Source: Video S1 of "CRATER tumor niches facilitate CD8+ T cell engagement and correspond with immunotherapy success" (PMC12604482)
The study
The authors image immune cells in endogenous skin melanomas of live, anaesthetised zebrafish, kept alive under the microscope by a water flow system, to study how CD8+ T cells and tumor cells interact.

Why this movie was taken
It is part of the basic description of tumors, apparently untreated. Red is mitfa-driven mCherry (melanocytes and melanoma cells); green is cd8a:EGFP (CD8+ T cells, and also some larger dendritic-shaped myeloid cells). The fish carry BRAF V600E and lack p53. "CRATER", labelled and outlined by a dashed line in the first frame, is the authors' name for a mitfa-negative pocket on the tumor surface lined by melanoma cells. Two clips appear to follow one another: first Figure 1E (scale bar 15 µm), later Figure S2E (scale bar 30 µm), regions of the same tumor. Upright two-photon imaging; 3D stacks with 2 µm spacing, every 6–8 min. The printed clock is h:min:s and may restart between clips; the last frame reads 6:55:02.

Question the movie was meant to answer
What do CD8+ cells do at and around these pockets over several hours?

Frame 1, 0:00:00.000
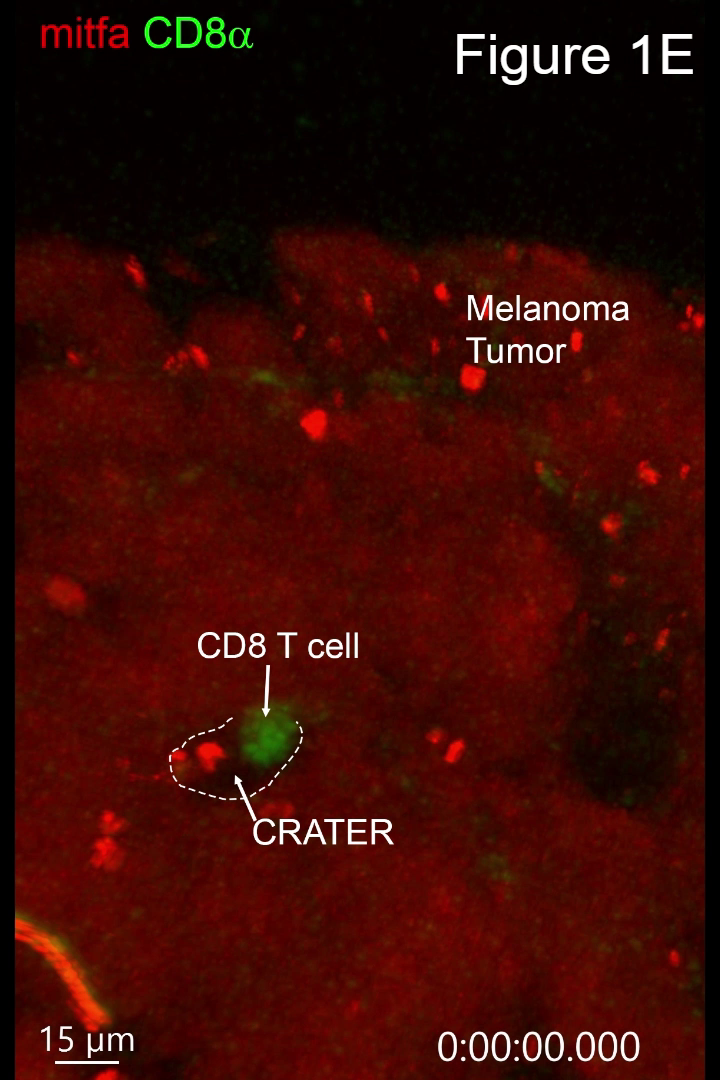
Melanoma cells driven by BRAF V600E in a fish without p53 have built a nearly continuous mass here, and a single CD8+ cell sits in a small gap in it. The tumor cells report mitfa activity through mCherry, while cd8a:EGFP marks CD8+ T cells and some larger dendritic-shaped myeloid cells.

In other systems, a CD8+ T cell crawls through tissue, scanning MHC class I on the cells it touches. When its receptor recognises antigen, it slows or stops, forms a synapse and may deliver perforin and granzymes. Dwell time and shape are therefore clues to engagement, though neither proves killing. The movie asks whether CD8+ cells pass through these pockets or stay and interact with the melanoma cells lining them.

At the start, the labelled T cell is rounded, roughly 13 µm across, and lies against the wall of a mitfa-negative pocket about 30 µm wide, where it could contact tumor cells directly. The pocket also holds compact mCherry-bright bodies, possibly melanoma fragments or small pigment cells. Elsewhere the tumor is sparsely infiltrated: faint EGFP follows the clefts between tumor lobes, perhaps from thin or out-of-plane cells, and a larger mitfa-negative area to one side has no obvious CD8+ cell. One frame cannot show whether the T cell is arrested or passing.

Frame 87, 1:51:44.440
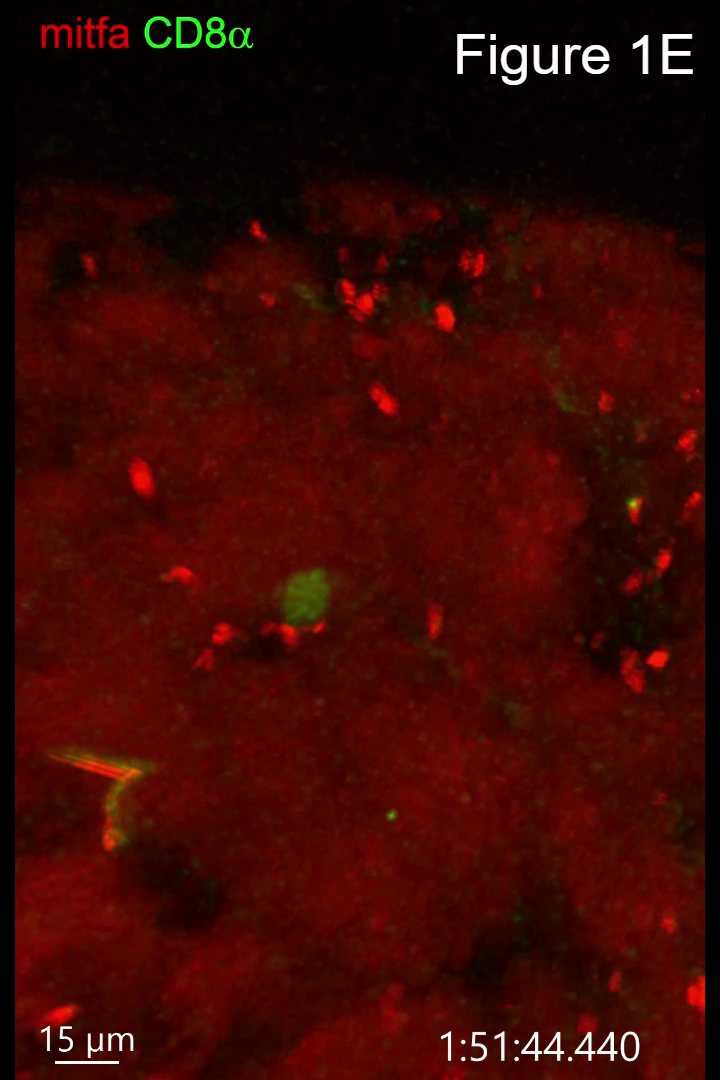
The CD8+ cell stays at this one pocket for nearly two hours, which favours retention over passing through. Its apparent climb is tissue drift, about 30 µm by now, since the pocket and surrounding tumor shift the same way. Relative to the tissue, the cell makes only a short early move of about 3 µm to the rim, then holds there, still rounded and about the same size. It has no clear leading edge, as a crawling T cell usually would. Antigen recognition on the melanoma cells lining the pocket could hold it, but so could adhesion, confinement or low motility; no receptor signalling is visible.

By 16 minutes the mCherry-bright bodies have gathered directly beneath the cell, and one or more stay against it as their shapes and number change. Similar bodies shift elsewhere without a CD8+ cell, so their movement is no evidence of killing. They are probably small motile mitfa-positive cells, either loose melanoma cells or pigment cells. Macrophages loaded with tumor material look less likely, because similar bodies in another of the study's movies, which carries a macrophage reporter, lack that reporter. The pocket looks narrower at the end, though a change in depth could explain that. The melanoma mass around it remains intact.

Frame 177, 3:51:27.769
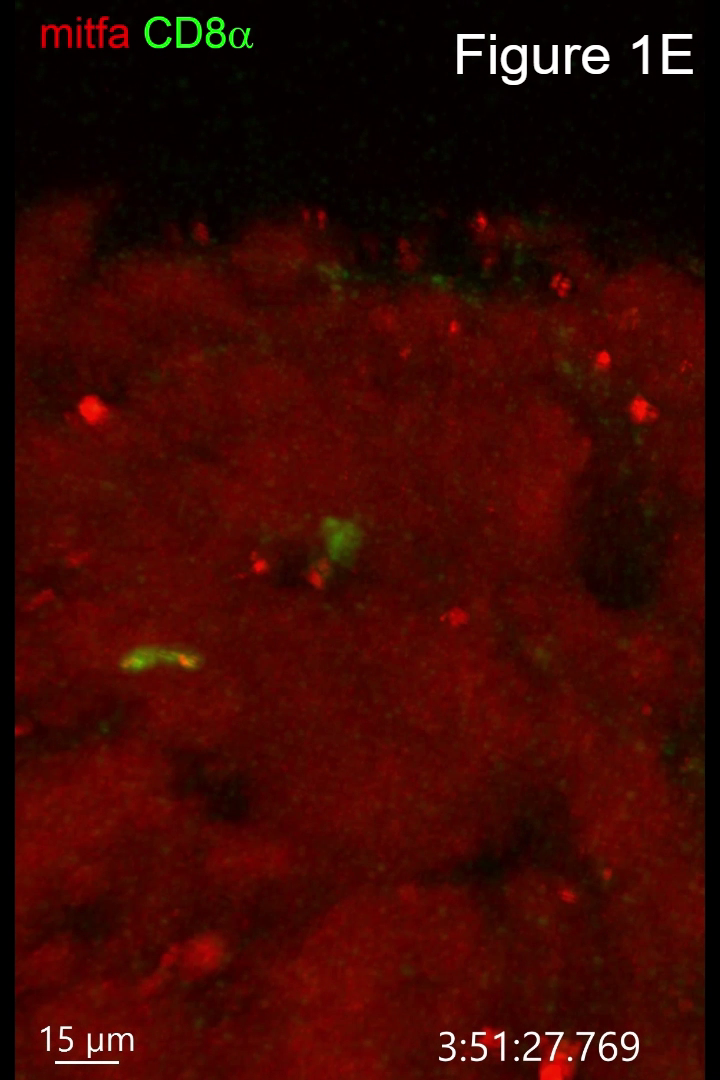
The CD8+ cell remains parked at the pocket rim after almost four hours, strengthening the case for retention: allowing for tissue drift, it stays within about 4 µm of where it began. Its EGFP, steady until about 1:35, has fallen to a little over half by the end, and the cell looks less regular, smaller and lobed. That could reflect renewed membrane activity while anchored, flattening or a change in depth. General bleaching is unlikely, because EGFP in the clefts at the tumor margin holds its brightness.

At least one mCherry-bright body lies against or over the cell in nearly every view, so a contact persists, but no transfer or killing can be read from it. Similar bodies come and go in other gaps within tens of minutes, fitting motile cells, phagocytes or debris.

The pocket widens again by about 2:07 and stays visible throughout, so the narrowing at 1:51 was not a lasting closure. Nearby, a bent structure bright in both channels loses one arm after 3:27; it is possibly a pigment or myeloid cell, or autofluorescent, and cannot be counted as a T cell. The lining melanoma shows no obvious loss.

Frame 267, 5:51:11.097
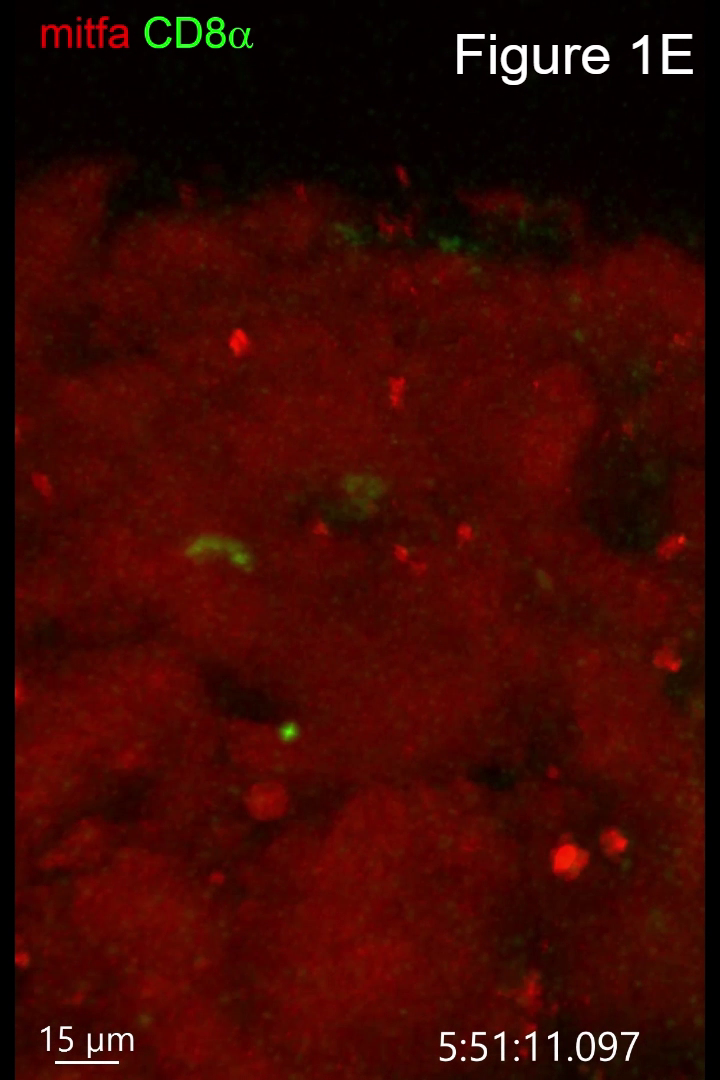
The CD8+ cell remains at the pocket rim, now for almost six hours, still within a few micrometres of its starting place after drift, but its EGFP falls further, to about a third of the starting level, and becomes faint and patchy. EGFP in the clefts at the tumor margin does not dim, so general bleaching is unlikely. The pocket itself loses contrast over the same hours, which fits the site sinking deeper under tumor; the cell may also be flattening, and its loss cannot be excluded. The mCherry-bright bodies beneath it spread apart after 4:23 and from about 5:03 lie mostly a few micrometres away, so the steady contact ends.

The nearby elongated cell comes roughly 15 µm closer to the pocket, partly through uneven tissue deformation. Its mCherry fades to the level of the surrounding tumor, the last bright end going after 4:47. It now looks mainly EGFP-positive, so a T cell or myeloid cell that had touched or carried tumor material is possible, but so is an autofluorescent structure changing depth.

At 5:51 a compact EGFP speck, only about 2.6 µm wide, flashes up beside another mitfa-negative gap where nothing was visible 8 minutes before. Similar specks flashed at 0:39 and 1:51 for one time point each, so debris is likelier than an arriving lymphocyte. The melanoma mass shows no obvious loss.

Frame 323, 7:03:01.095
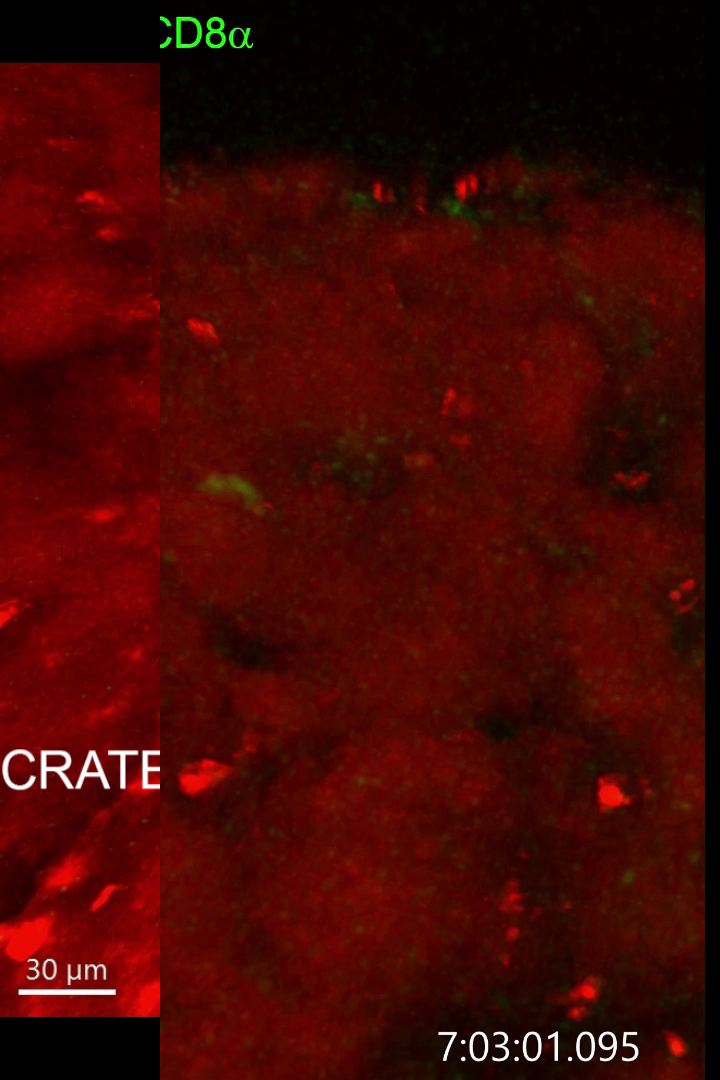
The CD8+ cell at the pocket never visibly leaves, but it can no longer be followed as a cell: its EGFP dwindles to faint patches, about a tenth of the starting level, within the still-open pocket by 7:03. After seven hours, long retention is supported, but whether the cell flattened, sank out of plane or died is not. The elongated EGFP-positive cell stays nearby and straightens from an arc into a short bar, making little headway beyond tissue drift.

The EGFP speck beside the other gap is gone within 8 minutes, and another, about 2 µm wide, flashes near the parked cell's pocket at 6:47 for one time point only. Neither is a cell settling in.

Large mCherry-bright bodies, about 10 µm across, come into view from 6:07. One appears stretched at 6:07, compact at 6:15, branched beside a mitfa-negative gap at 6:23, then compact again. That fits motile melanoma or pigment cells, or phagocytes loaded with tumor material, though individual identities are uncertain. The tumor mass remains intact; the brighter tissue sliding in is the next clip, not a response.

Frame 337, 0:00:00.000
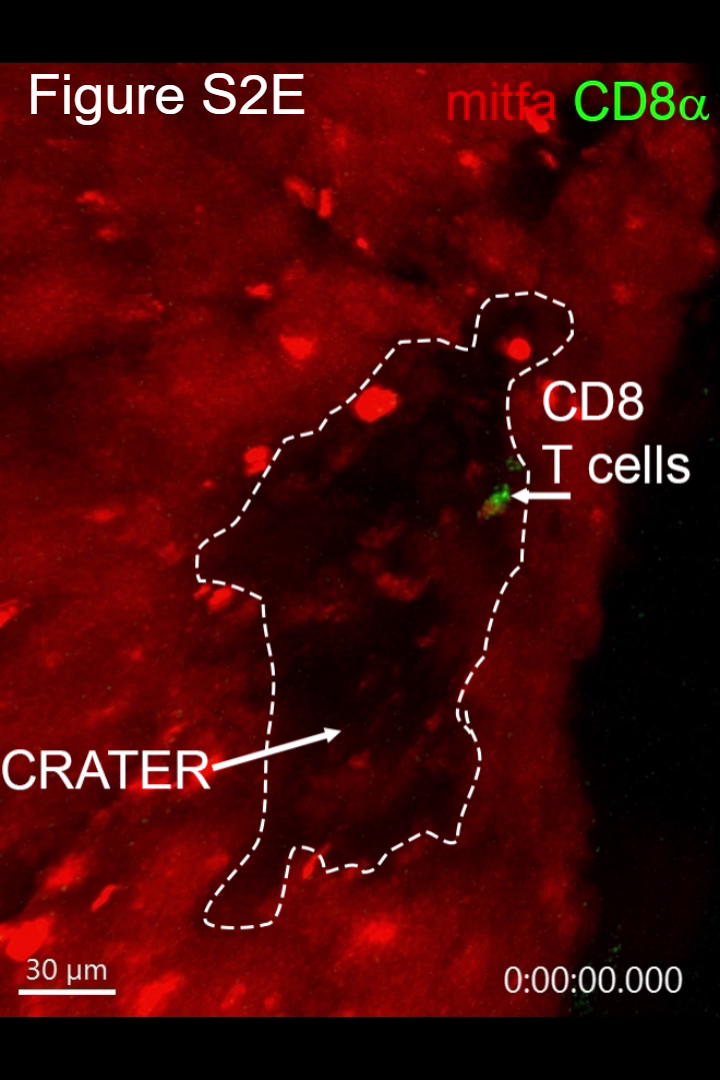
The tumor has not changed abruptly: the view moves to another region of the same melanoma and the clock restarts, so the brighter mCherry and the new cell arrangement cannot be read as a response. The first clip's last minutes show no recovery of the parked CD8+ cell.

Here the melanoma cells border a far larger mitfa-negative pocket, about 200 µm long and 80–100 µm across, separated from the tumor's outer edge by only a thin band of melanoma, roughly 20–40 µm. The pocket is not empty: dim mCherry-positive cells or fragments lie inside it, and compact bright ones along its rim. Unlabelled stroma, vessels or fluid could fill the rest.

The main CD8+ cell, about 8 by 12 µm, again sits just inside the wall, with a fainter EGFP patch about 12 µm away. The authors' label reads "CD8 T cells", so they count more than one; the patch is probably a second cell. mCherry overlaps the main cell's inner end, suggesting contact with or uptake of tumor material, or simple overlap in depth. Whether it is held there needs later frames.

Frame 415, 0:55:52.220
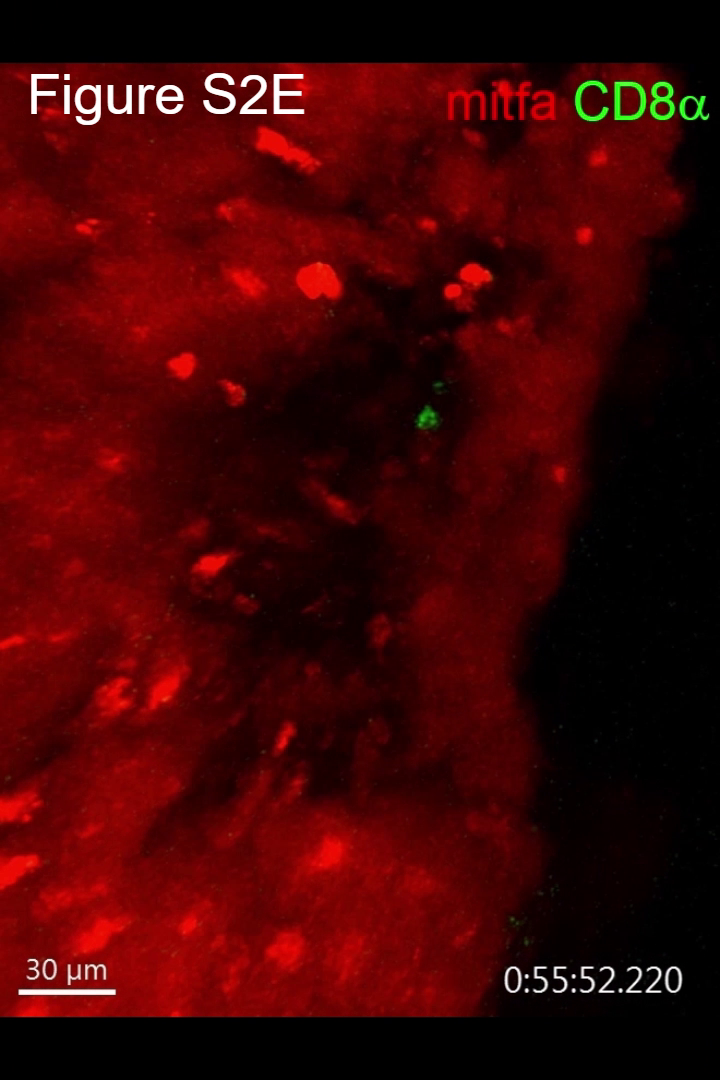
The CD8+ cell stays inside the pocket beside its wall for almost an hour, so this region also favours retention over passage. Much of its apparent travel is uneven tissue drift shared with the tumor edge and nearby melanoma; relative to the outer edge it moves inward by perhaps 10 µm. Within 16 minutes it changes from elongated to compact, about 8 µm across, and the mCherry overlap at its inner end disappears. That overlap was therefore more likely a passing contact or superposition than lasting uptake of tumor material.

The fainter EGFP patch keeps its place about 10 µm away, so it is probably a second, partly out-of-plane T cell, or another part of the same cell.

The mCherry-bright bodies are livelier: one at the rim changes shape and advances perhaps 15–20 µm, mostly early. The single body in the pocket's narrow recess elongates, then two or more occupy it, through arrival or splitting. They are not touching the CD8+ cell, so killing cannot be inferred.

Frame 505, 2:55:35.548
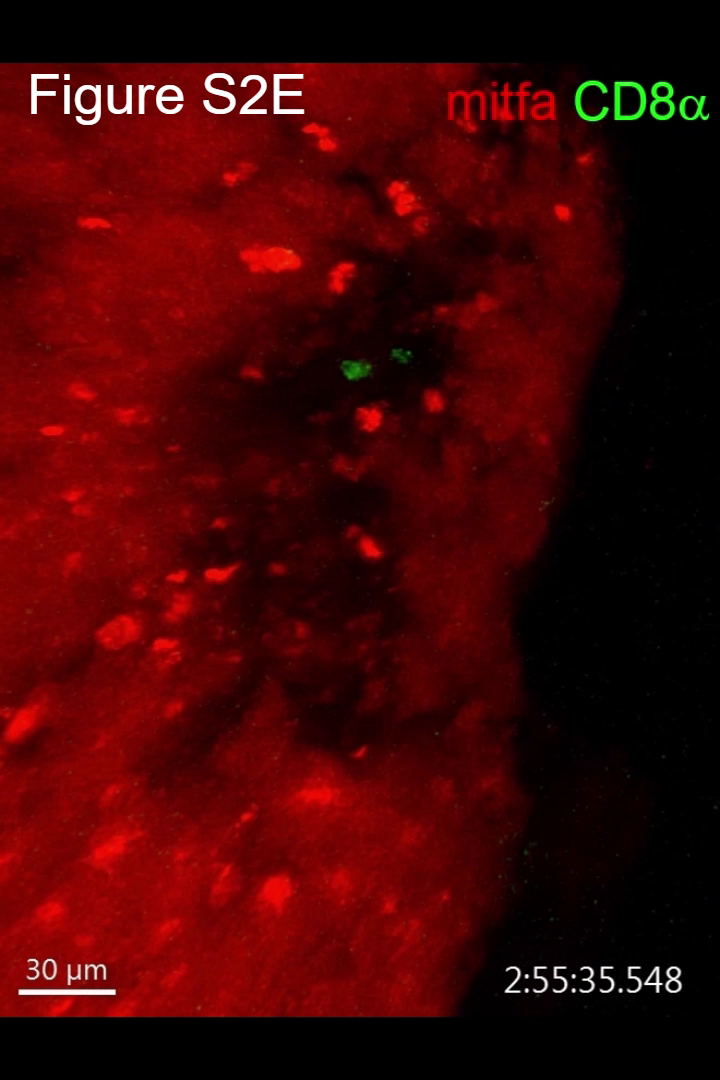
The CD8+ cell stays in the pocket for almost three hours but does not hold one exact place, so retention here does not mean complete arrest. By 1:43 it has wandered some 8 µm farther into the pocket; it then steps back about 9 µm within one 8-minute interval, together with its neighbour, while the surrounding wall barely moves. Between 2:15 and 2:55 it goes roughly 11 µm deeper, at about 0.3 µm/min. Cytotoxic T cells in a mouse melanoma averaged about 1.4 µm/min in the tumor core and 4.3 µm/min at its periphery (PMC7387409), so this cell is slow even for a tumor, as adhesion or intermittent contact-driven slowing could explain.

The weaker EGFP patch lags behind, separated now by about 15 µm with a clear gap, so it is probably a second CD8+ cell rather than part of the first.

mCherry-bright bodies now appear beside the pair: one abuts the main cell at 1:51, just after its step back, and others sit just below it from 2:07, leaving a gap by the end. Such changing proximity suggests brief encounters, but their identity is unknown and no killing is visible. At the rim, a rounded body becomes elongated by 2:15, consistent with motility. The pocket stays open and the surrounding melanoma intact.

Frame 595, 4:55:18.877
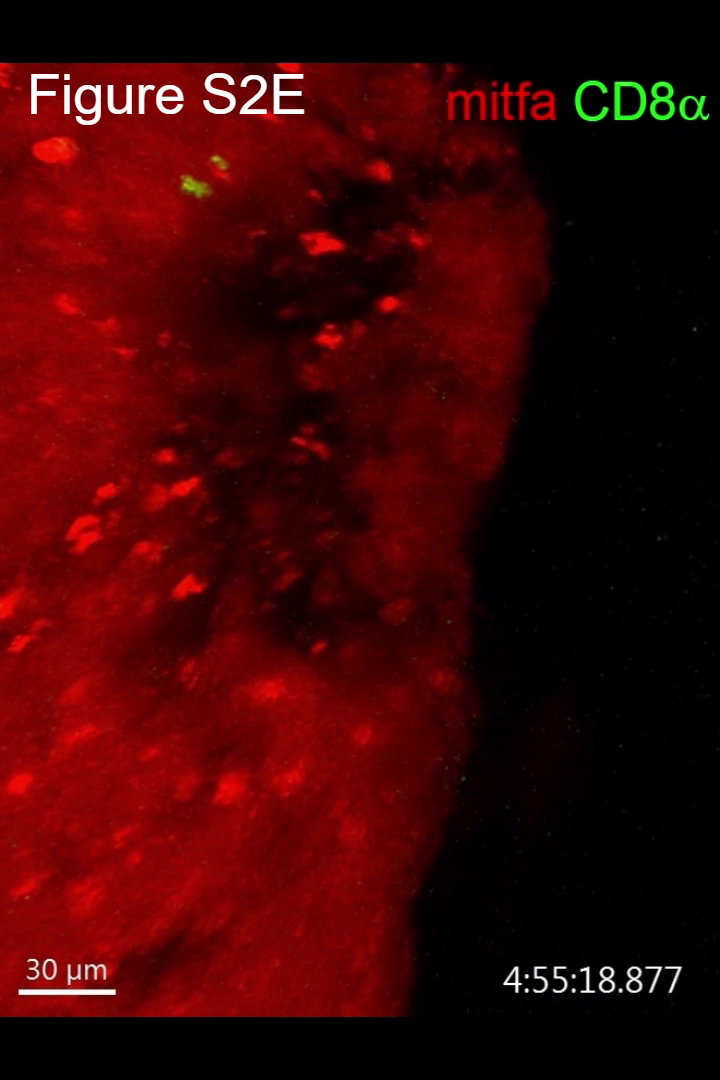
The CD8+ pair now leaves the pocket interior, so retention here lasts hours but is not permanent. After correcting for tissue drift, the main cell travels roughly 50 µm. Its fastest stretch is a run of about 22 µm between 3:27 and 3:43, near 1.4 µm/min, similar to the mean reported for T cells in the core of a mouse melanoma (PMC7387409). That run carries it across the inner pocket border by 3:43. It then slows to about 0.3 µm/min and by 4:55 lies wholly in or over the adjoining melanoma; overlap in depth could mimic entry. Renewed contact with tumor cells or denser tissue might slow it.

The smaller EGFP patch, trailing at first, swings around to the main cell's flank by 3:35 and stays about 10 µm away. Two CD8+ cells moving together is plausible, but one branched cell remains possible.

From about 3:51 an mCherry-bright body sits beside the smaller patch and overlaps it by 4:31, consistent with contact or carried tumor material, not proof of killing. Another such body moves from the rim into the pocket and stretches, so traffic across this border runs both ways. The pocket stays open.

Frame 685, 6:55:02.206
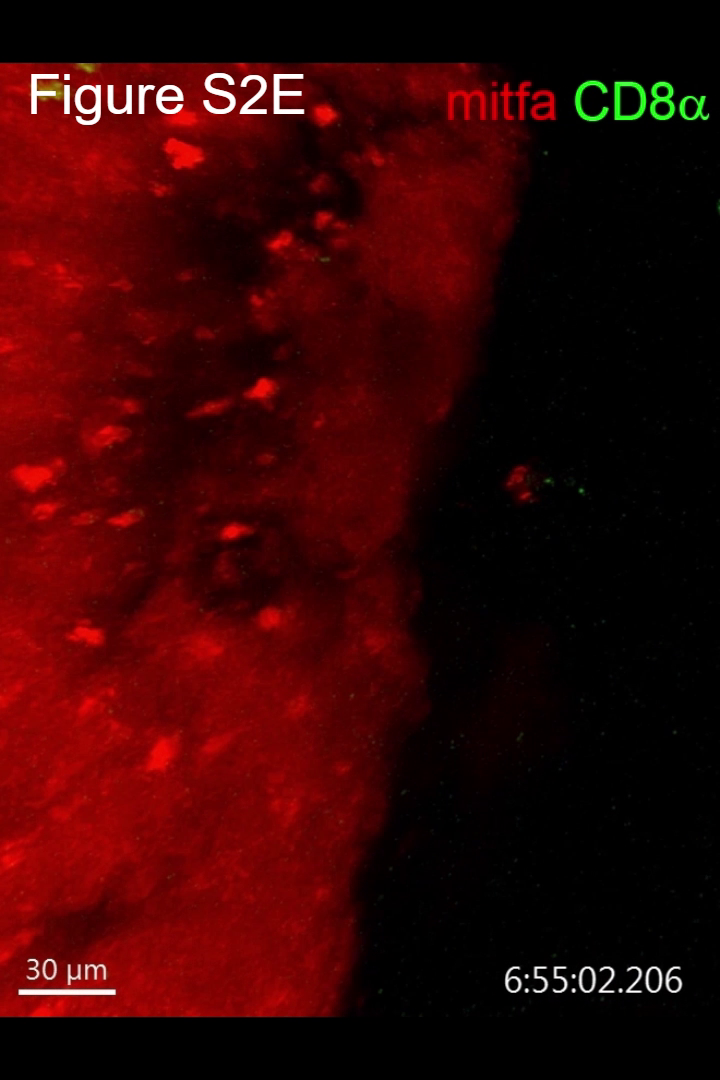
The CD8+ pair does not return to the pocket. It moves farther into or over the adjoining melanoma, probably by another 20–30 µm after allowing for drift, and is at the edge of the field by 6:55. That averages only about 0.2 µm/min, and a nearby mCherry-bright body shifts almost in parallel, so uneven tissue deformation may account for part of it. The two EGFP patches stay roughly 10–15 µm apart, still fitting two cells or one branched cell.

The mCherry-bright bodies keep changing shape, and one beside the lower pocket moves into the neighbouring melanoma, supporting motile melanoma or pigment cells; tumor-loaded phagocytes are not excluded. From 6:15 a fragmented mCherry body with EGFP specks appears beyond the outer tumor edge and shifts along it against the tissue drift. It may be shed material or a loose cell, but does not establish T cell exit or killing.

The pocket remains, though less distinctly. Together the clips show CD8+ cells lingering for hours, with departure possible; what holds them remains unresolved.

